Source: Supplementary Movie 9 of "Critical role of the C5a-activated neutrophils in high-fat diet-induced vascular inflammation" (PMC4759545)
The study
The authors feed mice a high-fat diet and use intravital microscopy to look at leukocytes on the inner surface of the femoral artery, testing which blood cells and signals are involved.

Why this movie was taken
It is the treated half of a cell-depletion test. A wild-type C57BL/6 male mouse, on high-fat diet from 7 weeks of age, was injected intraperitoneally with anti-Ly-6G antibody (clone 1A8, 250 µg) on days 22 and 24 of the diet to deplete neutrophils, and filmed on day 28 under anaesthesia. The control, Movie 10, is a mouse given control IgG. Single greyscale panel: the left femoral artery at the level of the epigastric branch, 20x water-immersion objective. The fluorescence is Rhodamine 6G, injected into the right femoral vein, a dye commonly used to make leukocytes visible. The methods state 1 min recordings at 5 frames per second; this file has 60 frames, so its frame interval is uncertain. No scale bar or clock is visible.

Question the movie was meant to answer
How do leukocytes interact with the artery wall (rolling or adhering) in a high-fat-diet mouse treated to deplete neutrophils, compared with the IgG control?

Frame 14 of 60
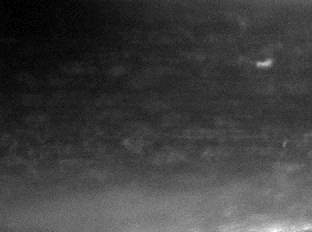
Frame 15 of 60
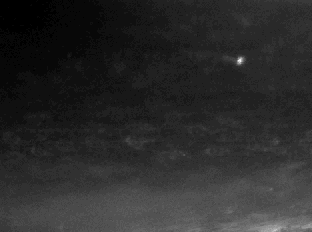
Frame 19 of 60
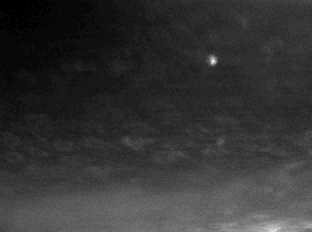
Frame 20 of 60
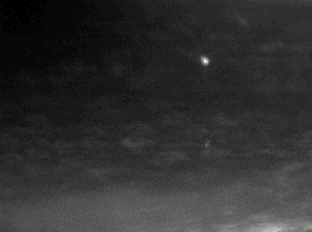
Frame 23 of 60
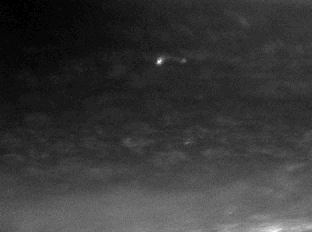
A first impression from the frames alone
The within-exposure jump drifts through the exposure, as if cells step once per heartbeat. Seen: the balance between rear and forward images drifts rather than varying at random. At 14-15 the forward image is the faint one. At 16-20 the cell is mostly single. At 22-23 a faint image trails behind. At 24-27 the two become nearly equal, and at 29-34 the forward image is faint again. A later, different cell repeats much of this order: rear faint at 46-47, near equal at 48-49, rear brighter by 51. Inference: a jump falls early, then mid, then late in successive exposures, which is a beat between two nearly matched clocks, with one cycle in roughly 20 frames. A mouse heart beats several times a second, so at the stated 5 frames per second it could be close to the frame rate or a multiple of it. The steps would then be gated by systolic force, with bonds setting how far a cell goes rather than when. This revises the summary, which treated bonds as main cause and the pulse as contributor. Blending during video conversion could also give drifting weights, but the continuous arc in 23 and the faint bridge in 29 favour real motion. At 60 the upper cell trails behind while the lower one shows a faint forward image, which a single global phase does not explain.

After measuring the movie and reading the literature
Artery-rolling white cells hop to a regular clock
In one movie, two of three white cells rolling along a mouse artery rested and then hopped about once per camera frame, at a moment that slid steadily through the exposure, as a regular clock such as the heartbeat would cause, though no heartbeat was recorded.

The heartbeat link could not be tested: no ECG or ventilator trace exists, and 60 frames do not make the stated minute at 5 per second. What follows is what the pixels show.

A rolling cell in the upper lane looks doubled because it rests, hops and rests again within one exposure. Two-spot fits show the share of light in the forward spot falling from 0.93 at frame 21 to 0.16 at frame 34, -0.061 per frame, R2 0.98. Each forward resting place becomes the next frame's rear place, to about 2 pixels over 14 links. Hops range from 4 to 26 pixels and make up 97% of the travel. A later cell (frames 45-51) chains the same way and drifts at -0.052. That is 2 of 3 upper-lane cells. The third (53-56) has no ramp, and at frame 60 the upper cell has left its old place while the lower cell mostly has not. Extending the first cell's line to the second misses by about a quarter of a cycle, so the clock, if shared, is not perfectly steady.

Blended video frames would imitate ramp and chain, but would share noise. Neighbouring frames do not (-0.015), while a deliberately blended copy does (+0.15).

A periodic driver slightly slower than the camera explains both ramps; random bond rupture alone does not readily do so. At 5 frames per second it would run at about 4.7 per second, plausible for an anaesthetised mouse heart (established knowledge). At a slower true rate a ventilator would fit, and the mice were ventilated. That pulse force starts the hop and adhesion sets its length is inference; neither was measured. Post-hop images sit 2-3 pixels to one side in all four cells fitted here, suggesting wall motion, but in Movie 16 the shift has mixed sign, so I give it little weight.

The drift repeats in none of five other movies. Movie 16 has one cell hopping at mid-exposure for eight frames and a second agreeing for three, but other cells there vary. Movie 10 was no better than its null and two of its chains disagreed. My automatic clock tests were negative in all six movies, and missed the fitted ramp too.

The source figures for this experiment show counts only. Flow-chamber microjumps (PMC4928115) are the nearest known result; regular timing in an artery is what is left as new. ECG with imaging above 100 frames per second would settle it.

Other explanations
1. Frame blending. Would also give chain and ramp. Against: neighbouring-frame noise correlation -0.015, same as longer lags; synthetic blend of these frames +0.15. About 2%.
2. Random bond-limited stick-slip or tether microjumps. For: known in flow chambers (PMC4928115); varied hop length; cell C and frame 60 fit no clock. Against: a linear ramp over 14 frames. About 15% as sole timer.
3. Ventilator. For: mice were ventilated, and a true interval of 0.5-1 s would put the hops at 1-2 Hz. Against: stated 5 fps. Cannot be excluded here. About 15%.
4. Wall or tissue shaking alone. For: side shift of 2-3 px. Against: net downstream hops up to 26 px. About 3%; may explain the close lower pair at 59-60.
5. Camera or illumination timing. For: Movie 16 cell c stays fixed to the frame for 8 frames. Against: main movie drifts. About 5%.
6. Two separate cells. Against: sites chain and shares trade smoothly. Under 2%.

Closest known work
PMC4928115 (opened), nearest: neutrophils make forward microjumps when tethers break in a flow chamber. Same: rolling by jumps. Left as new: jumps in an artery with regular timing and variable length.
PMC7010807 (opened): review of imaging leukocytes in the beating heart; treats heartbeats as motion to gate and calls beat-to-beat dynamics hard to capture. No hop-per-beat rolling in the passages read.
PMC3098847 (opened by search terms): mouse femoral artery leukocytes; only a reference-list passage matched, so its content is not assessed.
PMC3543396 (not opened; opening seen): filters cardiac and respiratory movement.
Six searches, open-access titles and abstracts only, found no hop-per-beat rolling; that is weak evidence of absence.

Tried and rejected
Frame blending: rejected with a synthetic positive control. Wall-patch sharpness as a heart clock: no clear cycle by eye, no formal test. Automatic phase tests: a check gave its best drift at zero in the main movie (p 1.0); a check found no within-frame agreement in any of 6 movies (p 0.68-1.00) and no significant period (p 0.13-0.79). Both miss the ramp fitted in the main movie, so they are uninformative, but they do not support a shared clock. Linker: one chain of 4 or more in the main movie. Movie 16 cell e fits failed; cells a and b are short with looser chains (dx to -6.9 px). No frame-rate metadata.

